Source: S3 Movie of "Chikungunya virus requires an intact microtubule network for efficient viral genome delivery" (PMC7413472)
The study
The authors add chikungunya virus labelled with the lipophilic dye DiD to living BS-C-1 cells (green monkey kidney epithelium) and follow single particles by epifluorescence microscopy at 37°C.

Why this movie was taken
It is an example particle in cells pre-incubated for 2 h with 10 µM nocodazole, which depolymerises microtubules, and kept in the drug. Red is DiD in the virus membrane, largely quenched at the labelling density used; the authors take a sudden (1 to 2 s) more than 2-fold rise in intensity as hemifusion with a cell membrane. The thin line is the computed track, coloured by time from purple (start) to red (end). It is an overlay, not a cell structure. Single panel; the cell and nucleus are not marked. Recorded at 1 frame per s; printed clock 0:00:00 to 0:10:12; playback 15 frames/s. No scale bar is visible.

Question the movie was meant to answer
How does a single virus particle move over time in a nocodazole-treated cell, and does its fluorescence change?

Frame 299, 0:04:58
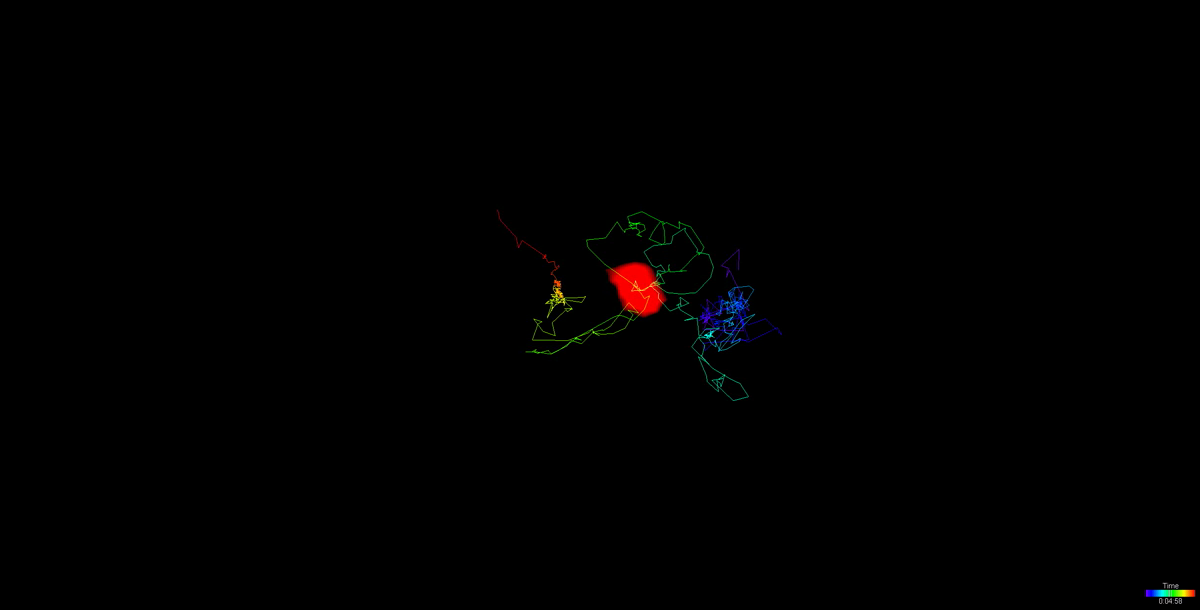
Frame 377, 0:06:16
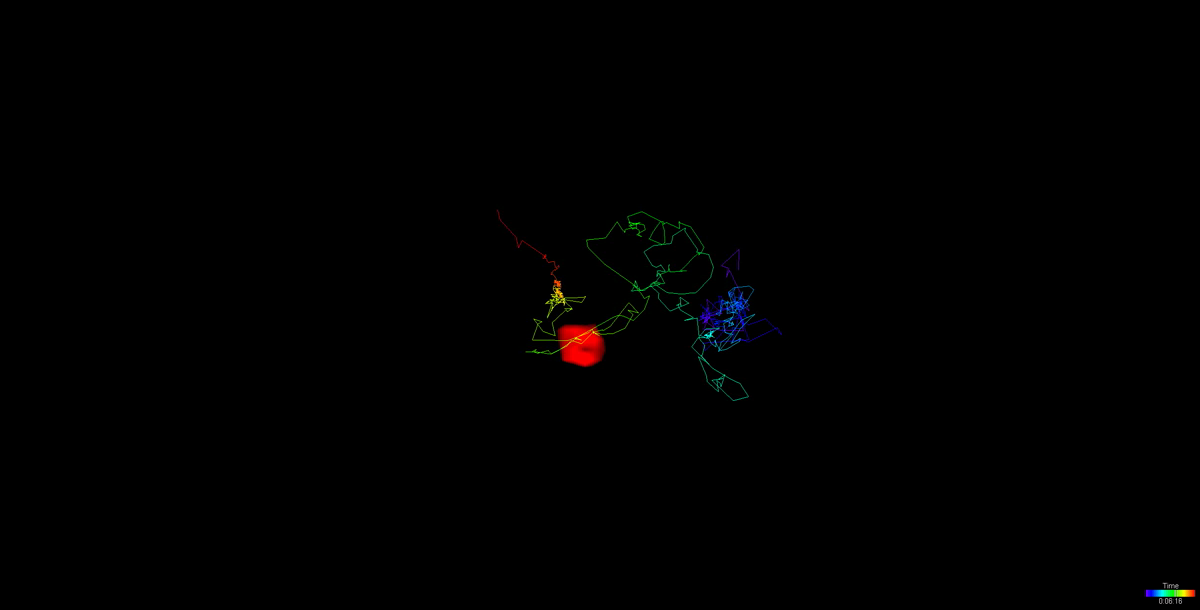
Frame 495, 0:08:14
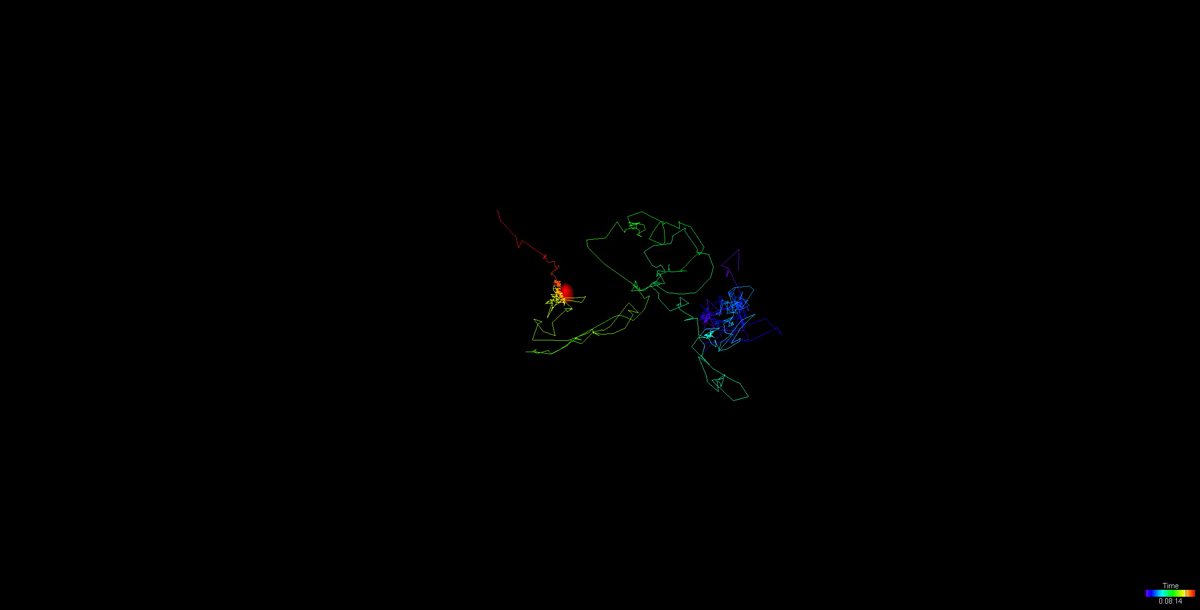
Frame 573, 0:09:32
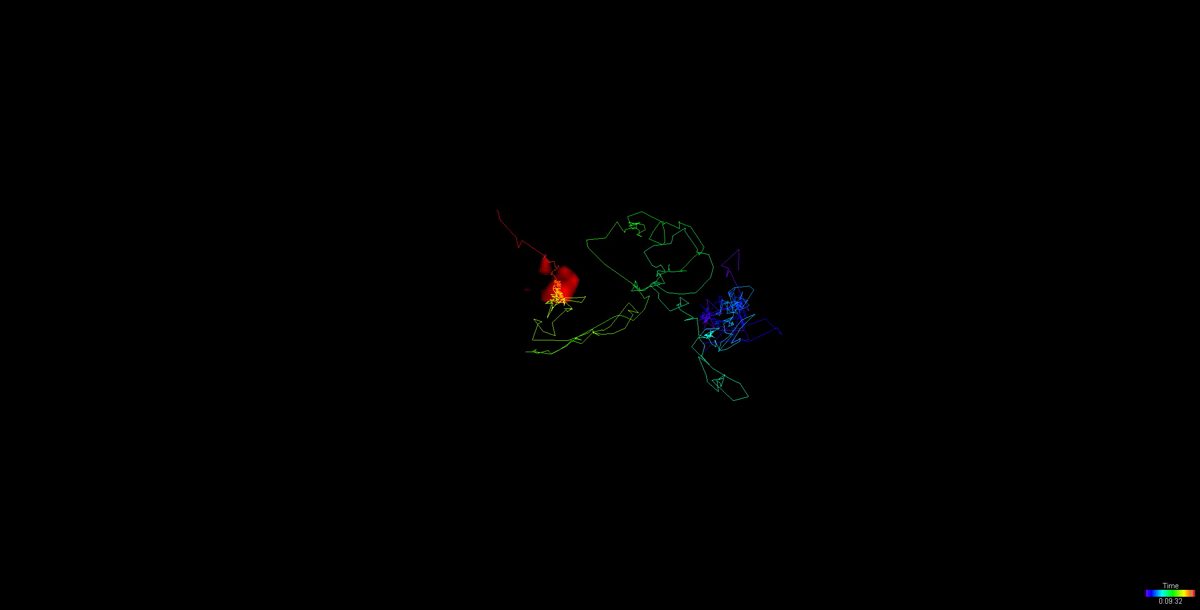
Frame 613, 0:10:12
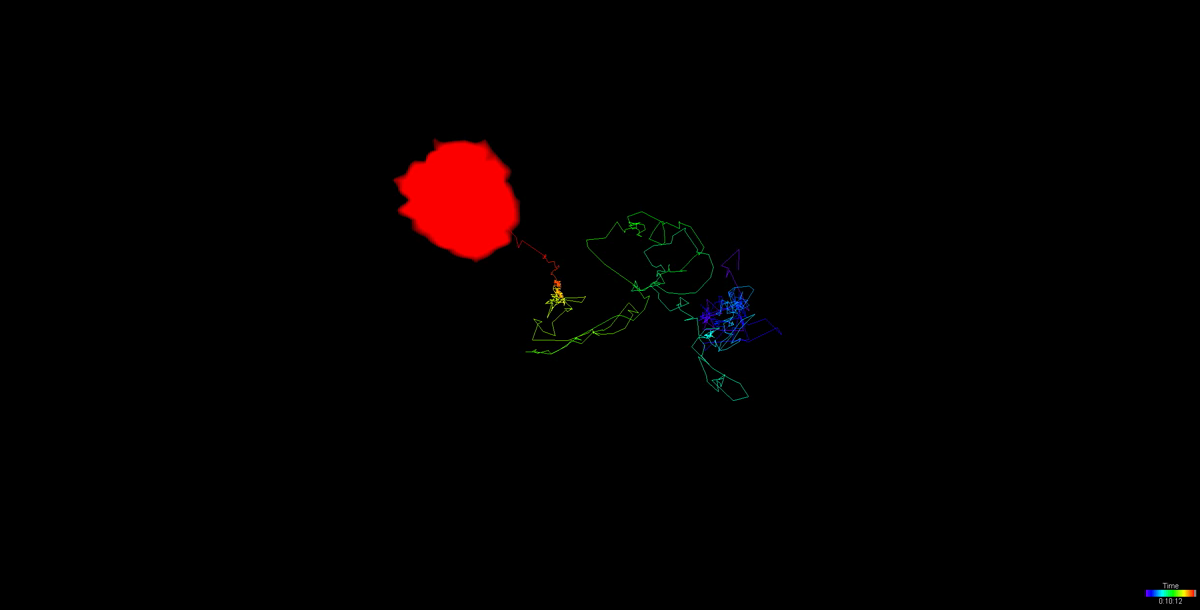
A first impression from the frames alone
Bright DiD signal vanishes within about 2 s without a preceding flash. Seen: the spot is large and saturated at 7:00, and by the notes still at 7:08, then only a faint speck remains from 7:10 and through the sheets at 7:16, 7:34 and 8:08. Gradual bleaching cannot do this. An axial jump, detachment of a surface-bound virion, or a tracker switch would fit. A less obvious option is fusion with an extensive fluid membrane such as the plasma membrane. Lipid dyes diffuse quickly there, so a brief dequenching could disperse between samples and look like simple loss. The later faint signal does not require that and may belong to another object. The summary notes a similar loss in S1, so it may be a recurrent step worth counting.

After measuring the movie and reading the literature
Virus spot fades suddenly, recovers, then fuses
A dye-labelled virus spot in one drug-treated cell suddenly became almost invisible at about seven minutes, crept back to its earlier brightness over three minutes and then gave the expected fusion flash, so the dip is more likely a loss of focus or a swap of tracked object than a hidden fusion.

The reader saw a bright virus spot vanish at about 7:08 to 7:10. That is real: one sustained step in this movie. Red signal falls from 489,812 at frame 429 to 4,688 at 431, and ten-frame medians differ 76-fold in clipped display units. Frame 429 is only slightly brighter than its neighbours, so there is no flash in the frames available; frame 430 was not decoded.

What the reader missed is what follows. A faint speck stays in the same knot in 56 of 59 frames up to 547, then brightens until frames 607 to 609 match the level before the drop. At 611 it jumps 5.3-fold, the hemifusion flash. All four movies end this way. A virion that had already emptied its dye into the plasma membrane could not do this, so fusion at 429 would require that the later object is a different particle.

The cause is untested. Focus loss needs z-data, unclipped frames or a second particle, and none exists here. The one blur test does not support it: at matched signal the spot is no clearly larger after the drop. I still think it likeliest (57%) that the particle left the focal plane and came back, with the display cut-off making dimming look like disappearance, because signal recovers and flashes on the same track, and S1, an untreated particle, shows in-place dimming with partial recovery. That is 1 of 3 other movies; S2 and S4 have only brief dips.

A tracker switch (30%) is the main rival. Published velocity falls at about 500 s, and the later spot is more confined over long windows, but position spread just before and just after the drop is the same (8.3, 6.4 v 7.6, 5.4 px). The last bright position is 42 px from the first speck. Against a switch, the knot was empty in 184 of 184 earlier frames with the bright spot away. An illumination or display change is 8%, helped by brief blackouts and flares in S1 and S2; plasma-membrane fusion is 4%.

The event is in the source paper. Fig 3A trace VI steps down at about 500 s, recovers and flashes at about 680 s, which is S3 shifted by 70 s; the passages read do not comment on it. Loss of tracked virus from the focal plane is discussed for HIV in PMC2762461, and true DiD loss by plasma-membrane fusion in PMC10510587. The observation stands; the fusion reading does not. A z-stack with a second, membrane-independent label would decide.

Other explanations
TRACKER SWITCH or departure of the bright particle (about 30%). For: long-window mobility is lower afterwards, published velocity falls; the last bright position (585,296) is about 42 px from the first speck (545,310); linking is by proximity and similarity of intensity. Against: no red in the knot in 184 of 184 earlier frames with the bright spot over 75 px away, versus 56 of 59 afterwards; 42 px lies within the tail of earlier steps (95th percentile 36-46 px). A newly arrived or previously out-of-focus dim particle is not excluded, and whether Imaris masked other objects is unknown.
LAMP, EXPOSURE OR DISPLAY CHANGE (about 8%). For: S2 has brief blackouts, some straight after a bright frame (355 to 357), and S1 a one- to two-frame flare at 69-70. Against: about 3 min of gradual recovery. Untestable, as the background is clipped.
FUSION WITH THE PLASMA MEMBRANE or another large membrane (about 4%). Needs a halo, a brief dequenching or a content label; halo untestable, no flash at 429, and none seen near 500 s in the published trace, nominally 1 frame/s. The same track recovers and later dequenches over 5-fold, so this survives only together with a tracker switch.
BLEACHING: rejected for the step; a slow decline (about 716k to 320k by frame 320) exists separately.

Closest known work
PMC7413472 (source, opened): same event plotted in Fig 3A VI, without comment in the passages read.
PMC2762461 (passages opened), nearest outside paper: in epifluorescence tracking of pseudotyped HIV, particles losing both colours together may have left the focal plane, for example during endosomal uptake; also seen, less often (12 v 45), with fusion-defective Env. Same: abrupt loss and focal-plane explanation. Differs: retrovirus, two labels, no recovery described in the passages read. Left as new: only that one chikungunya particle recovers and then flashes, which the source already plots.
PMC10510587 (passages opened): HIV pseudovirus DiD vanishes on fusion or hemifusion with the plasma membrane, shown with content and pH labels. Same: abrupt DiD loss, the first reader's mechanism. Differs: here the signal recovers and flashes.
PMC3297528 (passages opened): fast DiD loss by HIV hemifusion at the plasma membrane when endocytosis is blocked; DiD/Gag ratio used to correct focal drift.
PMC2592694 (passages opened): dengue-DiD in BS-C-1; only particles moving roughly within the focal plane were analysed.
The 2016 chikungunya tracking paper was not found in the open set.

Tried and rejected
Wrong crop, black frames, repeated. Halo or ring search: background clipped, uninformative. Blur at matched total signal: no clear difference, few frames. Dim object already at the knot: 0 of 184 frames, with 56 of 59 afterwards as positive control. Frame 429 as a flash: no; the same measure finds the real flash at 611 and in S1, S2 and S4. My earlier claim that mobility halves exactly at the drop (16 to 7 px) is withdrawn: the early window included travel into the knot. First multi-movie run ran out of memory, redone. Fig 3A VI read by eye, not digitised.

